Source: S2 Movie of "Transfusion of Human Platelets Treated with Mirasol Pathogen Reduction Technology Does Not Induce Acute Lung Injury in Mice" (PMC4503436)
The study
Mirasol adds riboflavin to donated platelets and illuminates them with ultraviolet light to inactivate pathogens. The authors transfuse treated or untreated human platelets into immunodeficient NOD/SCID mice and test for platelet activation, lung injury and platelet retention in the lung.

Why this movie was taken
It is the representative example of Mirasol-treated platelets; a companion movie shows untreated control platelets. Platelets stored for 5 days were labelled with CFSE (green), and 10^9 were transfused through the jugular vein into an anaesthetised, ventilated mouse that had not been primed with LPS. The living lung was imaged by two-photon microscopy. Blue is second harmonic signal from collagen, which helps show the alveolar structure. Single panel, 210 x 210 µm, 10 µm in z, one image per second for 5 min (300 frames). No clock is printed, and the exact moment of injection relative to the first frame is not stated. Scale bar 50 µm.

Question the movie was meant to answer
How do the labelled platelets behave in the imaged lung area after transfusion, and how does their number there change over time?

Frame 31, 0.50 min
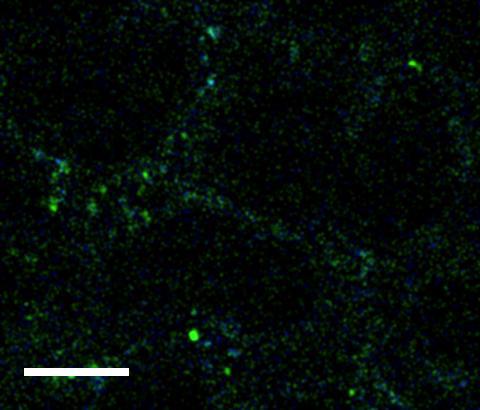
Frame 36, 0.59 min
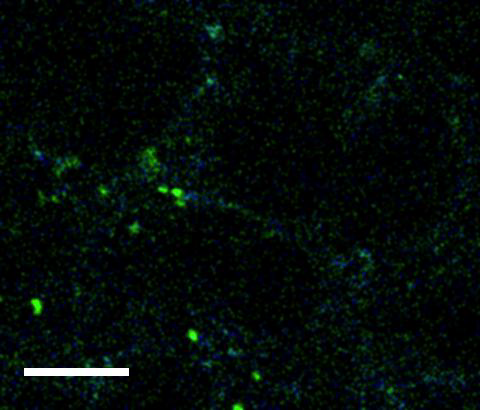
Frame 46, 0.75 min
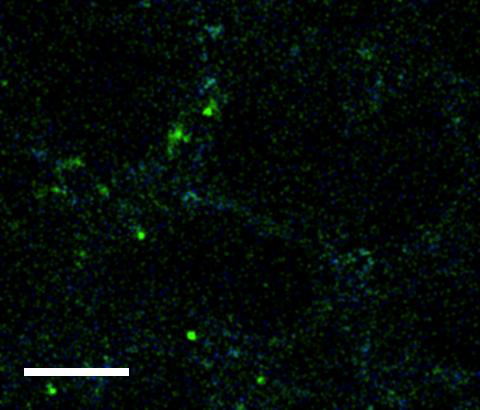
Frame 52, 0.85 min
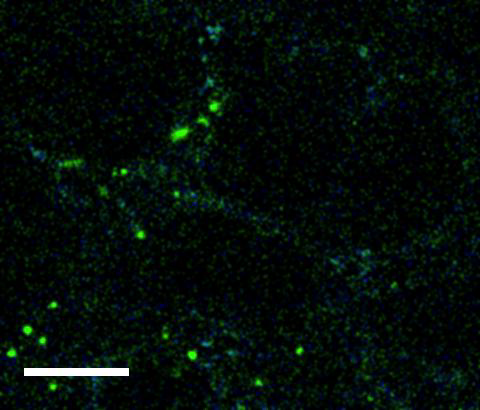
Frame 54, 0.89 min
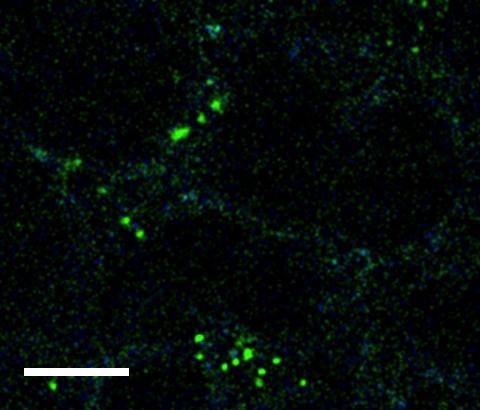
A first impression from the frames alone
A diffuse, leukocyte-sized CFSE patch moves slowly up the septum and stalls beside an already held platelet. Seen: a small spot keeps its place on the upper branch from about 0.42 to 0.70 min. A dim, irregular patch about 9-10 µm long moves toward it from 0.57 min, covering roughly 17 µm between 0.59 and 0.75 min, or nearly 2 µm per second. It stalls where that spot was, becomes compact and bright by 0.85 min, and forms the base of the beaded chain. Inference: the first platelet may have acted as a seed or marked a narrow segment. The size, diffuseness and slow speed could mean platelets carried on an unlabelled leukocyte. The notes describe the patch and the spot separately but do not link them.

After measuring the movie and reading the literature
Platelet clump lodges as held spot leaves
In one event, a dim green body carrying several platelets' worth of label creeps up a lung wall, pauses about 12 µm short of a small held spot, jumps about 9 µm in one second and lodges, while the spot leaves within the next second or two; so the movie does not show a new body settling on a platelet that stays held.

The deciding labels are missing. Nothing marks leukocytes, vessels or depth, so what the patch is, and why it stopped, cannot be tested here. What follows is one event in one Mirasol movie.

The first reader saw a small platelet held on a lung septum and a larger dim patch creeping towards it and stopping beside it, and proposed that the platelet seeded the stop and that a leukocyte carried the patch.

Both objects are real. The spot keeps one place from about frame 31 to 46, where nothing shone before frame 24. The patch is 7-10 µm by 3-5 µm, has shifting sub-peaks, and carries the signal of very roughly two to six single bodies.

The order of events differs from the report. The patch moves at 2.4-3 µm per second, almost stops for seven seconds about 12 µm short of the spot, jumps 8.8 µm between frames 45 and 46, and is then fixed. The tissue does not shift. A bright body appears higher in the septum in the same frame, which suggests, without proving, a local pulse of flow.

Patch and spot are side by side for one frame. At frame 47 the spot has left its site, and the patch stays some 28 seconds without it. That speaks against seeding. The spot may have been moved on to become the second bead, but that bead is about twice as bright in matched apertures, so identity is unproved.

I tested whether bodies tend to lodge beside held ones. The answer depended on how tracks were linked. A looser version gave an excess in both movies (10 of 58 and 19 of 60), against my reading. When both bodies had to coexist, Mirasol showed none (3 of 58, 5.2 expected); control kept an excess only at the lowest threshold (17 of 60), not against small time shifts. I take this as no support for seeding, not as proof against it.

The control movie also has diffuse platelet-rich patches, so they are not special to Mirasol. Fig 5E prints the resulting chain; the text I read counts retention and does not describe the event. The nearest work shows platelet-bearing neutrophils crawling over minutes to join aggregates in diseased lung. The likeliest reading is a small platelet clump moving stop-and-go and lodging briefly; a platelet-laden leukocyte remains open. Interest is modest.

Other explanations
1. Platelets on an unlabelled leukocyte, about 25%. For: size and pauses fit; lung neutrophils deform in capillaries under 5 µm and many transit slowly; the source says NOD/SCID mice have normal neutrophil numbers. Against: no label, and a clump fits equally. Test cannot be run.
2. Spot seeds or catches the patch, about 5%. For: adjacent for one frame; a looser first scoring gave an excess of holds beside held bodies (10 of 58, expected 6.0, p 0.03). Against: the patch nearly stopped 12 µm short; the spot left while the patch stayed; when both bodies must coexist for 3 more frames, Mirasol gives 3 of 58 (expected 5.2), and 2 of 54 and 1 of 46 at higher thresholds.
3. The patch, or the same flow, moves the spot on to become bead 2: about 15%, an add-on to the best reading or to rival 1. For: later spots are in line at frames 46-48. Against: both later spots appear together at frame 47; bead 2 carries about twice the spot's signal in matched apertures.
4. Different capillary or depth for spot and patch: not excluded; the spot lies about 5 µm off the lodged patch.
5. Optical artefact, about 5%: against, the short axis is only 3-5 µm, the neighbouring spot stays sharp, and the field does not shift. A local depth change remains possible.

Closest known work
Nearest: PMC10906226 (opened, passages). Live mouse lung; platelet-bearing neutrophils crawl over minutes to join an existing neutrophil-platelet aggregate, which grows. Same: a platelet-bearing body moving to a held one. Differs: both cells labelled, smoke plus flu, minutes, lasting joining; here the held spot leaves.
PMC3815158 (opened, passages): UVC-treated human platelets form large aggregates in lungs of LPS-primed SCID mice; tissue staining, no motion.
PMC12126238 (opened, passages): lung neutrophils deform and many transit slowly; no transfused platelets.
PMC4503436 (source, opened): same movie; retention counts only.
LEFT AS NEW: a single observation of a lodging body with the neighbouring spot leaving; no paper found in 10 searches describes it.

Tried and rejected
Whole-field drift or focus step at frame 46: rejected.
Stalls beside held bodies, all versions: (a) first tracker, Mirasol 2 of 67 (expected 5.9), control 10 of 57 (11.8); (b) looser linking, which goes AGAINST my reading: Mirasol 10 of 58 (6.0, p 0.03), control 19 of 60 (12.1, p 0.004); (c) requiring both bodies to coexist: Mirasol 3 of 58 (5.2), 2 of 54, 1 of 46; control 17 of 60 (10.9, p 0.01) at the lowest threshold, but not against small time shifts (p 0.21) nor at higher thresholds (11 of 45, p 0.15; 5 of 42, p 0.68), a check. The result depends on linking; hops of one body explain most of (b) in Mirasol. None is a test against matched empty vessel sites, which need a vessel dye.
Holds ending as a neighbour began: 10 of 59 in Mirasol (expected 1.1, p 0.002), control 5 of 61 (1.9, p 0.05); listing the Mirasol cases showed mostly small shifts of one object, so not evidence for displacement.
Diffuse-object counts: control count contaminated by tissue glow, not used to compare treatments.

